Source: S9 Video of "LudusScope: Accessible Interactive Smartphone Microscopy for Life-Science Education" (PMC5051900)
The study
The authors build a low-cost, 3D-printed smartphone microscope for teaching. Four LEDs around the sample, worked by a joystick, shine light from the sides so that users can stimulate swimming microorganisms and watch, track and measure them on the phone.

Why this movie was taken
Most of the work uses Euglena gracilis alone; here it is mixed with a second microorganism, Volvox, to try the device on a mixture of species. Volvox was observed in a droplet on a glass slide because it is too big for the microfluidic chamber. This is a single transmitted-light colour view with no fluorescent marker; a diffused white LED gives the background illumination. Euglena are the small elongated cells, about 50–80 µm long; Volvox are the large round bodies, about 300 µm in diameter. Playback is real time. The frames supplied show no clock, scale bar or label; which directional LED is on, and when, is not stated in the text.

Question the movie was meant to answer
How do Euglena and Volvox each move when light comes from one side, and does the presence of one affect the motion of the other?

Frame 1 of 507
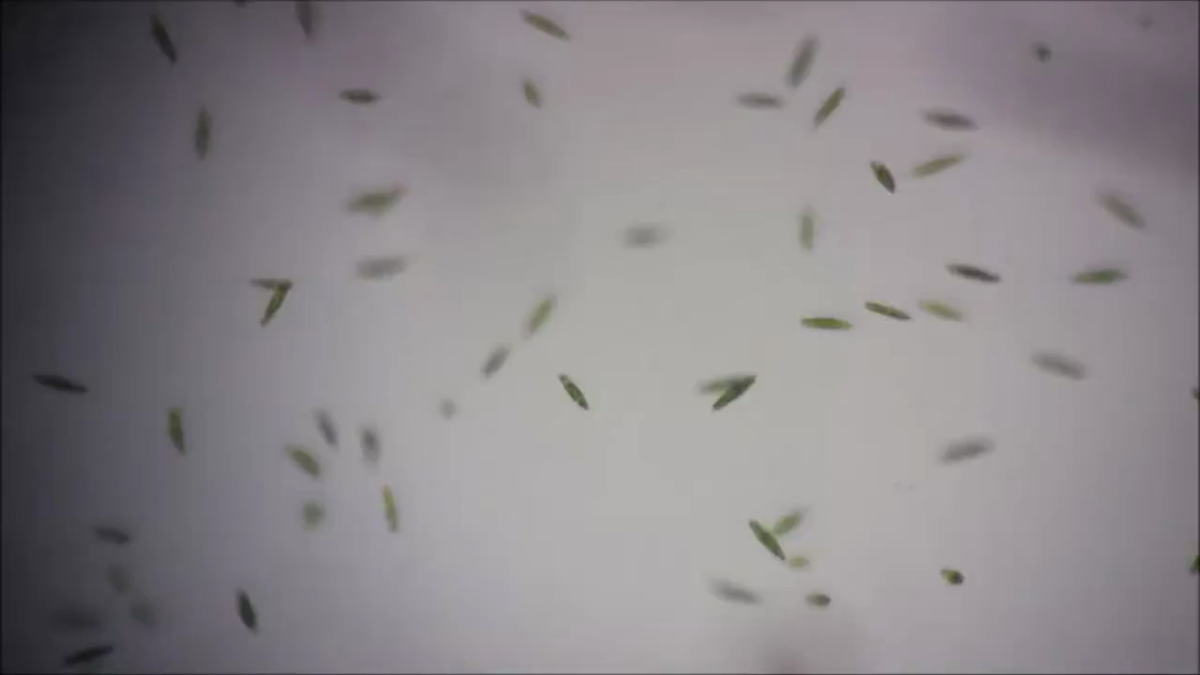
Two green algal swimmers, unrelated and built very differently, share this droplet, and the experiment asks how each steers when light comes from one side and whether either disturbs the other. Euglena gracilis is a single cell pulled by one emergent flagellum, rolling about its long axis as it swims. In earlier work, a photoreceptor at the flagellar base, rich in light-activated adenylyl cyclase, was periodically shaded by the nearby eyespot during each roll, so side light modulates the beat and turns the cell, generally toward weak light and away from strong light. Volvox is a hollow spheroid of many biflagellate somatic cells; it steers without a nervous system because cells facing the light change their beating as the colony spins.

For now, only Euglena are in view, with no Volvox body visible. Most cells hold the extended spindle shape typical of swimming, their chloroplasts making them green. They point in many directions with no clear common heading, so the population shows no obvious alignment to a light source, though one frame cannot reveal swimming direction. Sharp and blurred cells together show that they occupy several depths, so crossed pairs may merely overlap. The few short, round outlines are probably cells seen end-on or contracted.

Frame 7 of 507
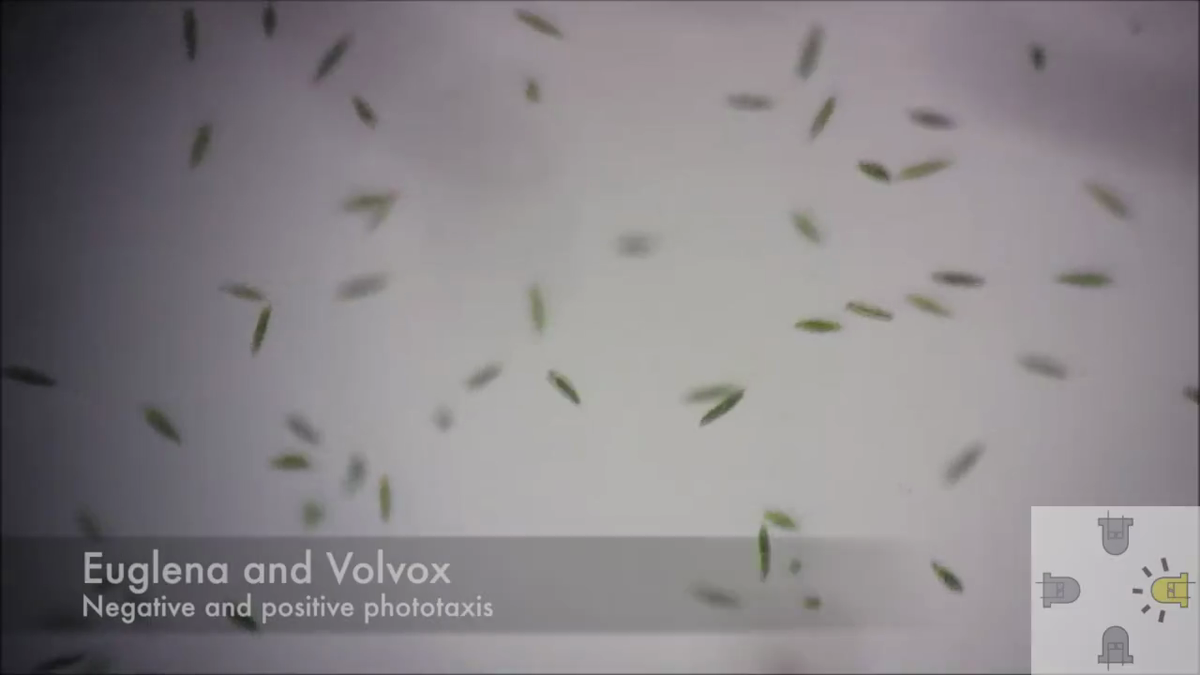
Many Euglena are now swimming away from the lit side, the first sign of negative phototaxis. The on-screen diagram marks the right-hand LED as on, although its fade-in does not show when the light was switched. Cells lying roughly along the light axis advance lengthwise away from it, most by a fraction of a body length. Others barely travel but swing their long axes, several by tens of degrees, and one near the upper edge moves slightly the other way. These unequal paths argue against simple droplet flow, though a small shared drift could add to the movement.

The turning cells are probably still reorienting, or wobbling on helical paths. In other work one flagellar stroke can turn a Euglena by about 20° in 50 ms, while a full roll takes about a second (PMC11588070), so steering swings this quick are possible within a fraction of a roll. Headings remain scattered. One short outline lengthened into a spindle, consistent with an end-on cell tilting into view, or a contracted cell extending. Volvox is still absent, so neither its response nor any interaction can be judged.

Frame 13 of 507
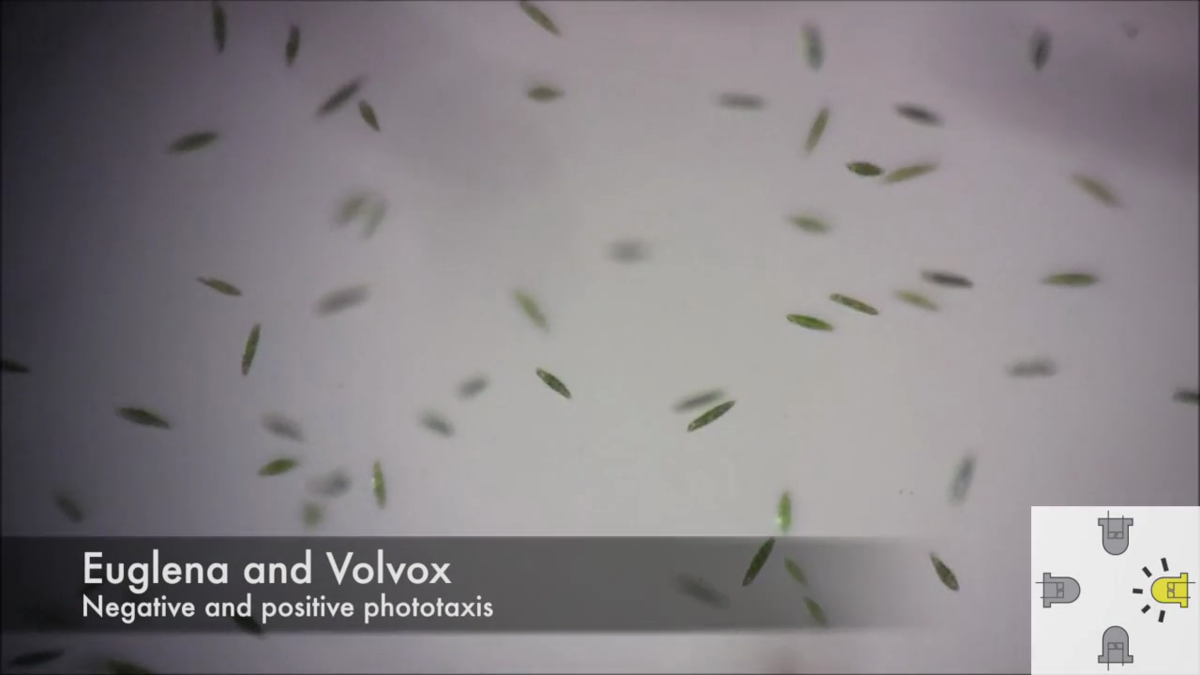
Most Euglena keep swimming away from the lit side, but their steering is still uneven. Cells lying near the light axis advance lengthwise by about a quarter to nearly half a body length. Others turn: one in the upper left swings from steeply tilted to nearly along the axis, and another lower on that side also comes into line. Two near the lower right instead turn almost crosswise, probably because each cell responds from a different heading and roll phase.

In the upper left, at least two cells shift toward the lamp, so a uniform drift cannot explain all the motion. With no unlit baseline, though, negative phototaxis remains the likely reading rather than a proven one.

Several nearly round outlines quickly became narrow spindles. Cells tilting out of an end-on view explain this better than contracted cells stretching, since euglenoid shape change is usually slower. Volvox is still absent.

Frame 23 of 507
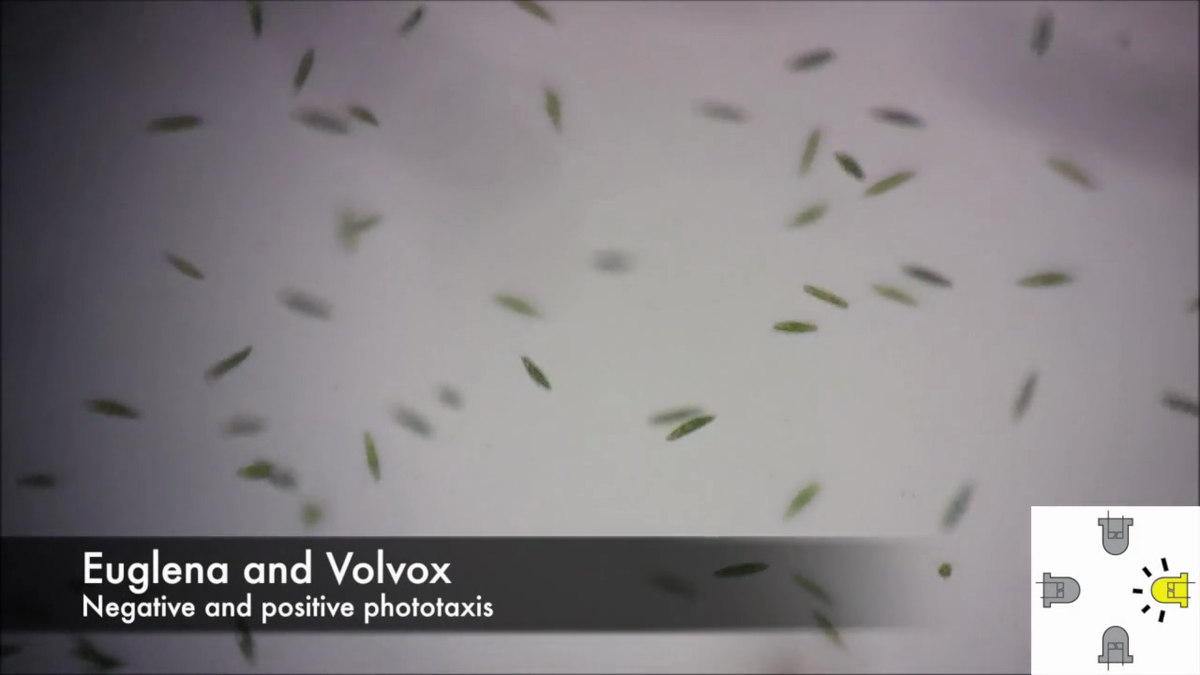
The Euglena are still sorting out their headings: some turn onto the light axis while others turn off it, and net travel stays mostly away from the lit side. One near the lower middle swings smoothly from steeply tilted to almost along the axis, and another at left turns partway. In contrast, one near the right edge turns from along the axis to steep, and one in the upper middle does likewise. Two at the upper left again advance toward the lamp.

At ordinary video rates, ten frames last about a third of a second, less than one roll at the roughly one per second known for Euglena (PMC11588070). A strong flagellar turning response, or the wobble of helical swimming, would fit swings this large in so short a time.

Near the lower right, a spindle shortens to a small disc without widening. Contraction should fatten it, so it has probably tipped end-on. Volvox is still absent.

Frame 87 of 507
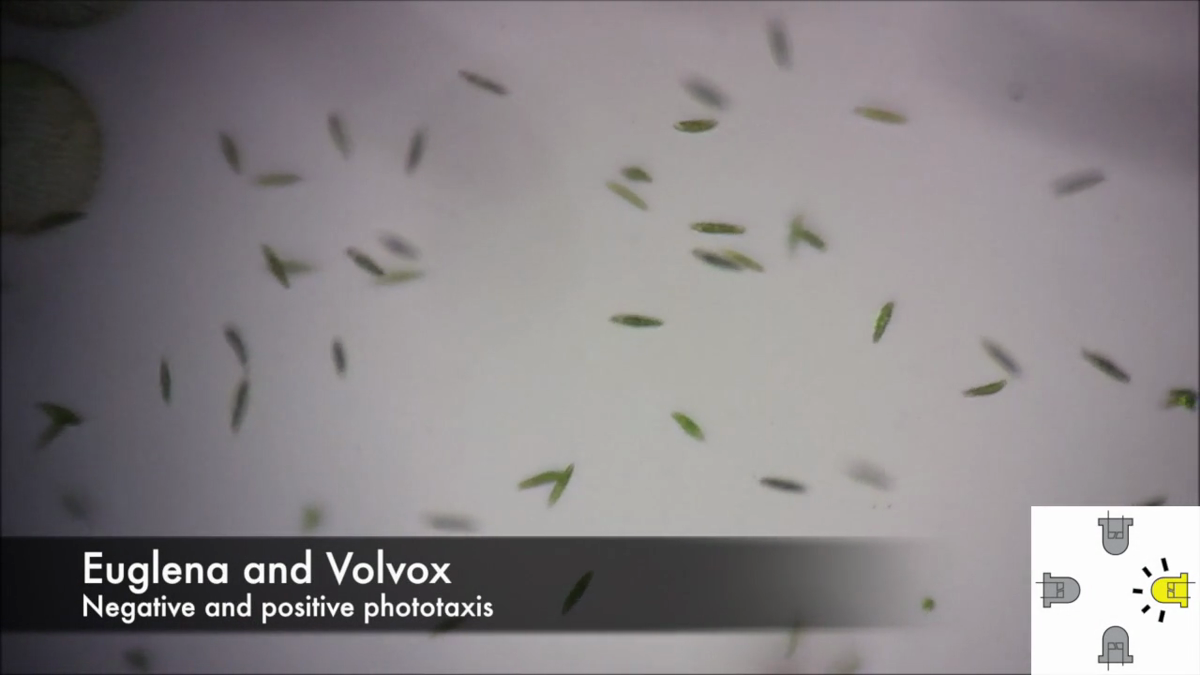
The first Volvox has arrived, and it travels opposite to most of the Euglena. Its leading edge advances steadily from the unlit side toward the lit LED, and a second colony shows at the upper edge. This fits positive phototaxis, with the colony's somatic flagella driving it lampward, though one short approach without an unlit control is thin evidence.

Euglena still move mainly away from the lamp. One near the centre covers nearly three body lengths while its tilt rocks back and forth about a nearly constant course. This supports helical wobble over true turning for many earlier swings. The water is not quite still: tiny suspended specks creep away from the lamp at roughly a fifth to a third of the Euglena's pace, and a pale ring-like particle moves nearly as fast as the cells. A slow drift therefore adds to the retreat, but Euglena travel mostly along their own long axes, so swimming supplies most of it. The Volvox is heading against this drift.

The disc at lower right lengthened into a spindle and became a disc again, consistent with repeated end-on tipping. One Euglena overlaps the Volvox's lower rim without obvious deflection, but they may lie at different depths.

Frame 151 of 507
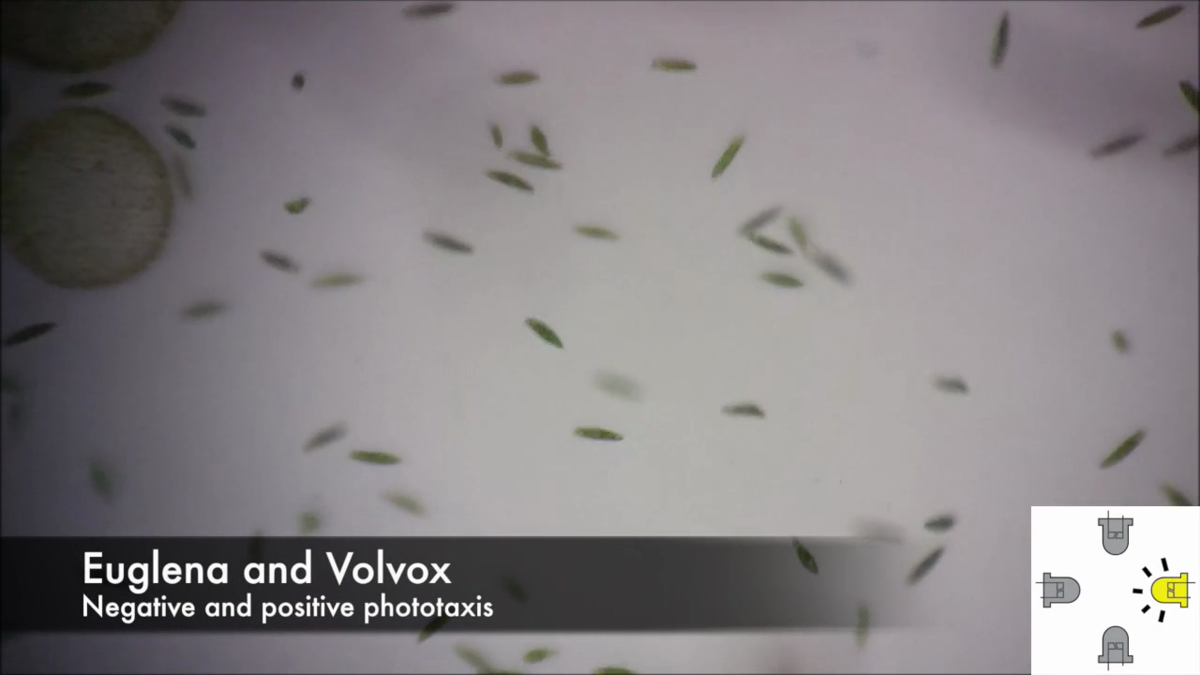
The two species keep separating under the same lamp, which strengthens the case for phototaxis of opposite sign. The nearer Volvox glides lampward, covering almost half its diameter while also sliding obliquely across the light axis. Several central Euglena go the other way, covering three to four body lengths, roughly twice the colony's distance. Their paths slant too, nearly antiparallel to the Volvox's. The drifting specks share the Euglena's slant, so part of it is probably slow flow, not an oblique light direction. One shared current could not produce both motions, and the Volvox swims against it.

The second Volvox shifts mostly across the axis, so its lampward steering remains unclear.

More Euglena on the unlit side now lie near the common course, but alignment is incomplete: a cell leaving the crossed pair advances, then swings through a large angle with little progress, probably a true reorientation rather than wobble. Another Euglena's silhouette overlaps the nearer Volvox, which keeps moving undisturbed. Any contact has no obvious effect, though the two may simply be at different depths.

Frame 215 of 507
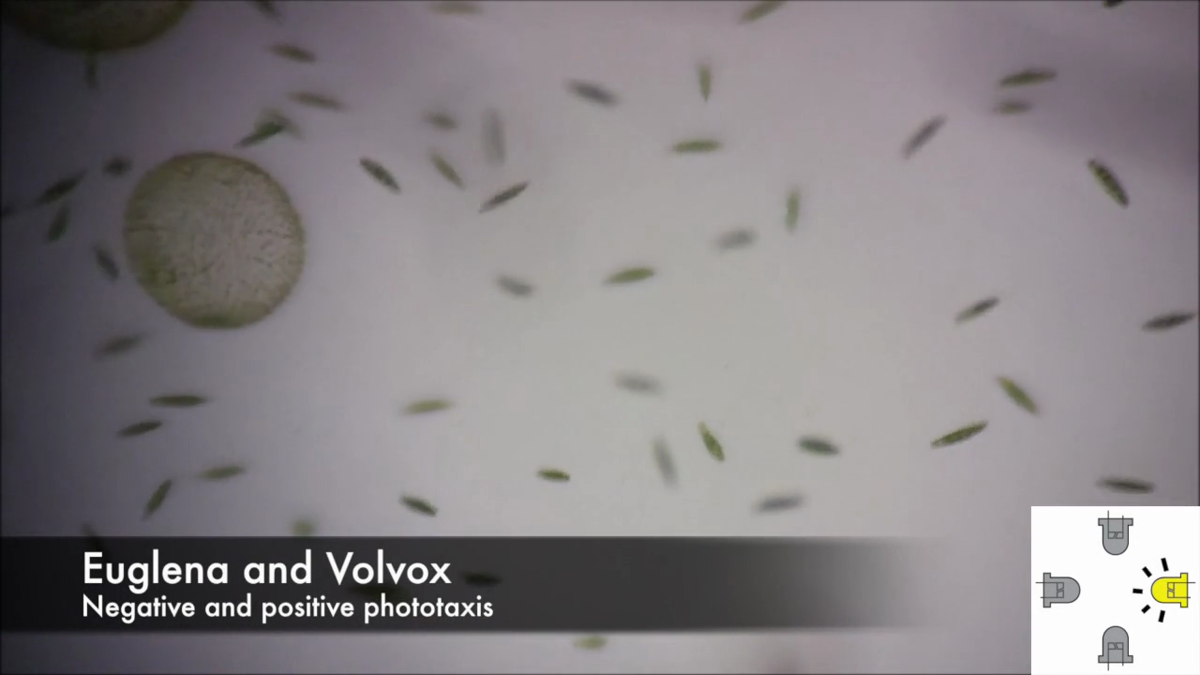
The nearer Volvox is steering more directly toward the lamp and swimming faster, covering about three-quarters of its diameter, some 60% more than in the previous equal interval. Its sideways slide nearly stops by the end. Its surface pattern slides slowly across the swimming direction, showing that the colony spins about its axis of travel, the motion that lets each somatic cell sample light and shade. The second colony still moves little.

Euglena now show the first clear effect of the colony. One turns, then crosses its silhouette and accelerates to more than twice its earlier pace. A slower one nearly stalls ahead of the lower rim, then is carried rapidly backward once the rim reaches it. A third reorients with little progress and speeds up past the upper rim. The Volvox's flagella probably sweep these cells along: their effective strokes are directed toward the posterior pole (PMC2920248), so water beside the colony should stream opposite to its course. Some self-driven acceleration remains possible. The colony's own advance is not visibly disturbed.

Another Euglena holds a path about 45° off the axis while neighbours run almost along it, so alignment is still incomplete.

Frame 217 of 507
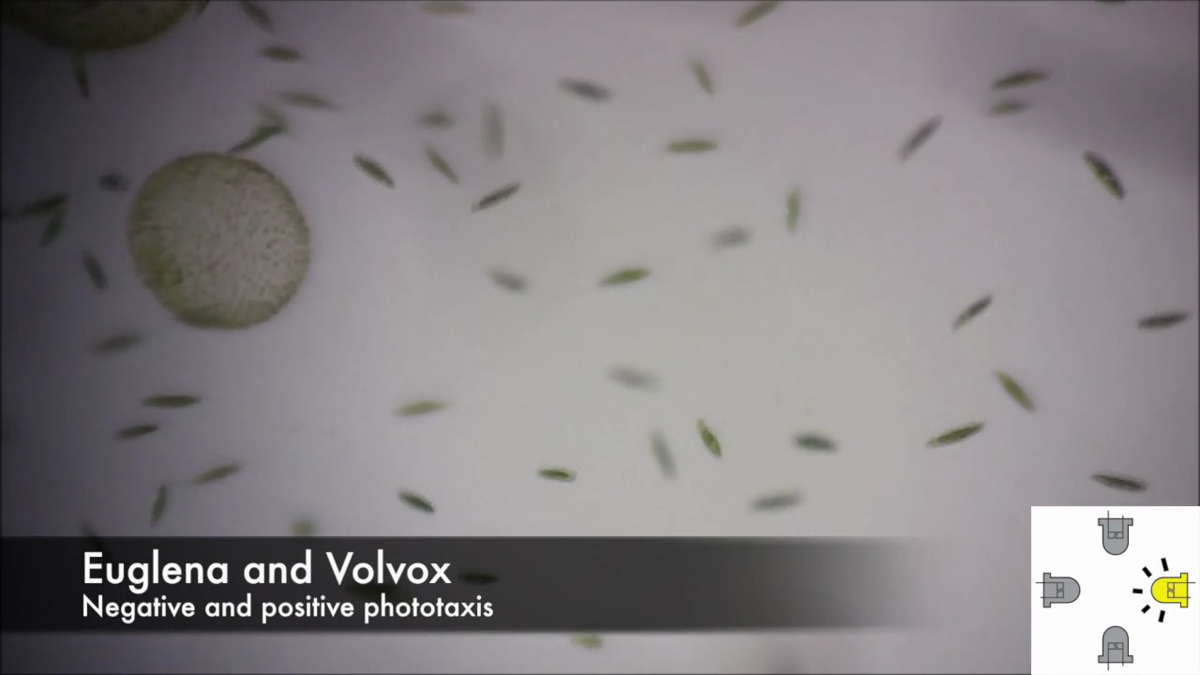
Over these two frames, probably under a tenth of a second, both species simply hold their opposite courses. The nearer Volvox advances lampward by about 3% of its diameter with almost no sideways slip, while most Euglena in open water shift a few percent to a fifth of a body length the other way. At ordinary video rates and the stated colony size, each would be moving at very roughly 100 µm/s. That suits steady flagellar swimming by both, though such small shifts are imprecise. The darker patches on the Volvox keep their places within its outline because its spin is too slow to show over so short a step.

Small tilts continue among the Euglena: one near the upper middle leans off vertical, and a short one near the lower middle edges lampward as its outline lengthens, probably wobble or tipping rather than steering. A Euglena heading along the Volvox's upper side now has its tip at the colony's rim, but neither visibly deflects, so an encounter cannot yet be distinguished from overlap at different depths.

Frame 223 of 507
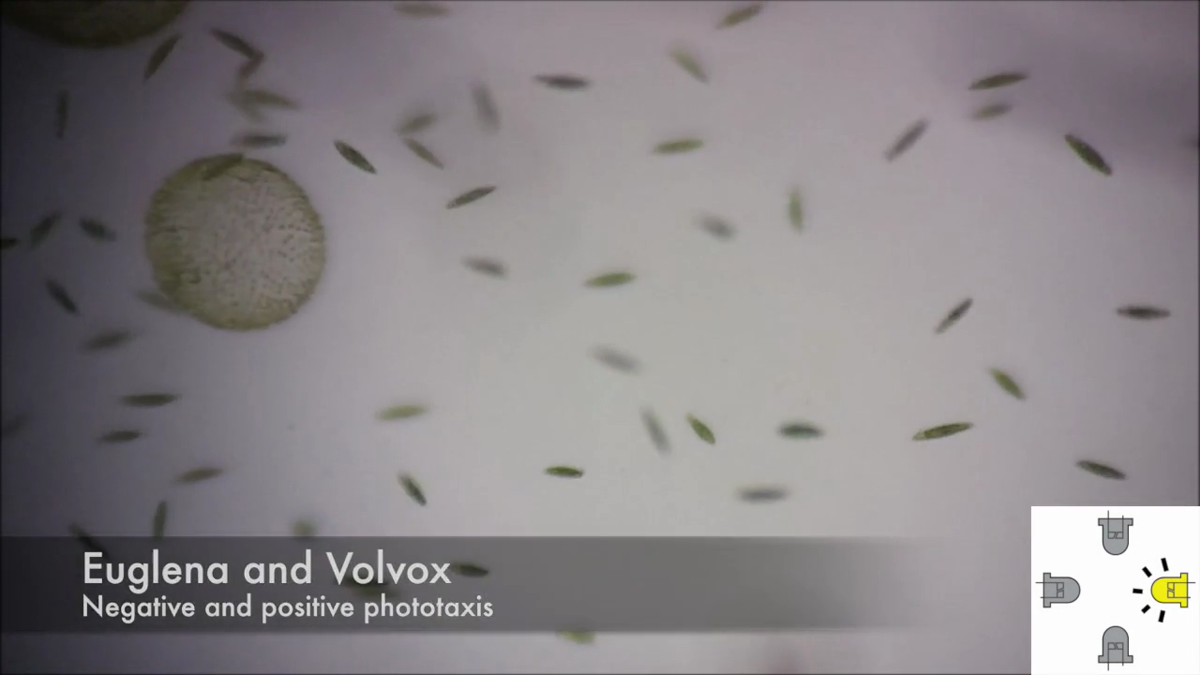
The Volvox keeps its lampward course while Euglena stream past it faster than they swim in open water. The colony advances by about 9% of its diameter at the same steady pace, with almost no sideways slip. The Euglena that had reached its upper rim crosses onto the colony's silhouette and covers most of a body length without bouncing. Another, blurred beside the sharp rim, emerges quickly from the lower trailing side. Most open-water Euglena meanwhile advance only about a quarter to half a body length away from the lamp. The extra speed suggests that the passing cells lie within the current driven by the colony's flagella, probably a little above or below it, close enough to be carried but without blocking contact. Neither passage deflects the colony.

The short cell near the lower middle edges lampward throughout, so I would correct my wobble-or-tipping reading: it is probably swimming slowly toward the light, perhaps before reorienting. Phototaxis therefore biases the Euglena population without every cell conforming at once.

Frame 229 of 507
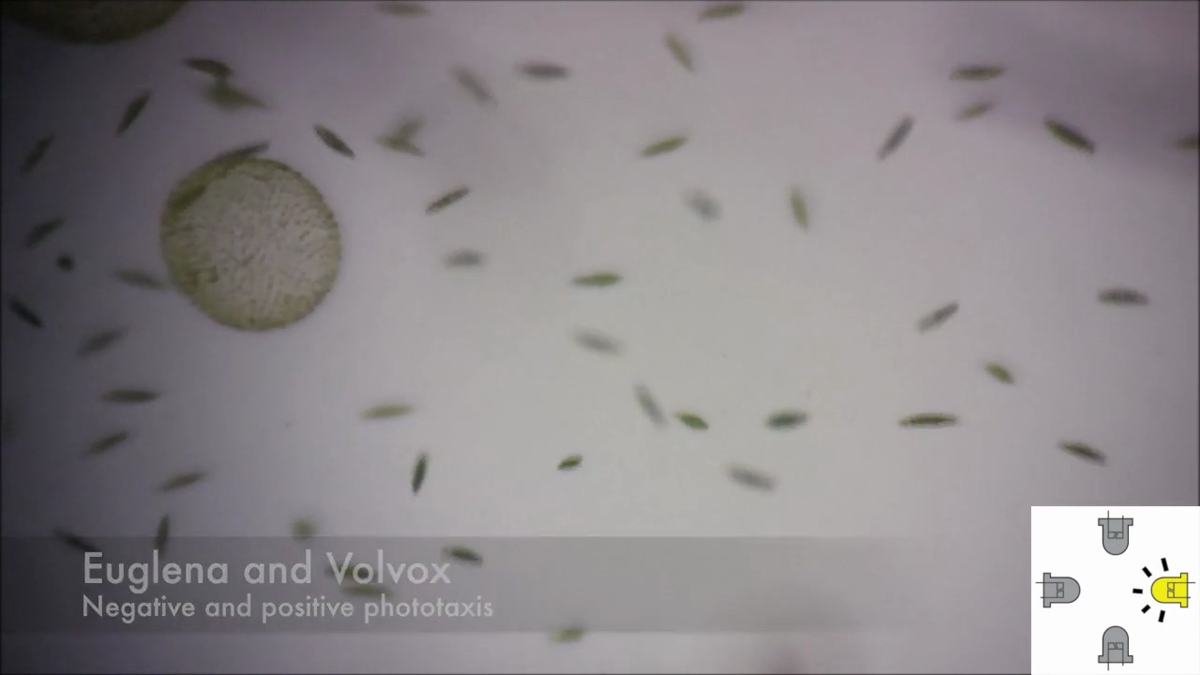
The Euglena are still steering in three dimensions as the population retreats from the lamp. The slow cell near the lower middle, which had been edging lampward, now shortens by roughly a third without fattening while its tilt reverses. It has probably tipped out of the focal plane, which supports the suspected reorientation, though its new heading is unclear. A neighbour swings from about 50° off the light axis to nearly along it with little progress. Another swings through crosswise, so wobble and true turning remain mixed. A retreating cell beyond the Volvox similarly becomes a small disc.

The Volvox again advances about 9% of its diameter lampward, keeping its pace. The blurred Euglena slows to an ordinary swimming pace as it draws clear of the trailing side, while the one over the colony is still moving at well over twice that pace. This rise and fall with closeness fits passive carriage in the colony's flagellar flow. A third now reaches the upper rim, tilting as it arrives. That tilt could be local flow, contact or its own wobble, but the colony does not visibly deflect.

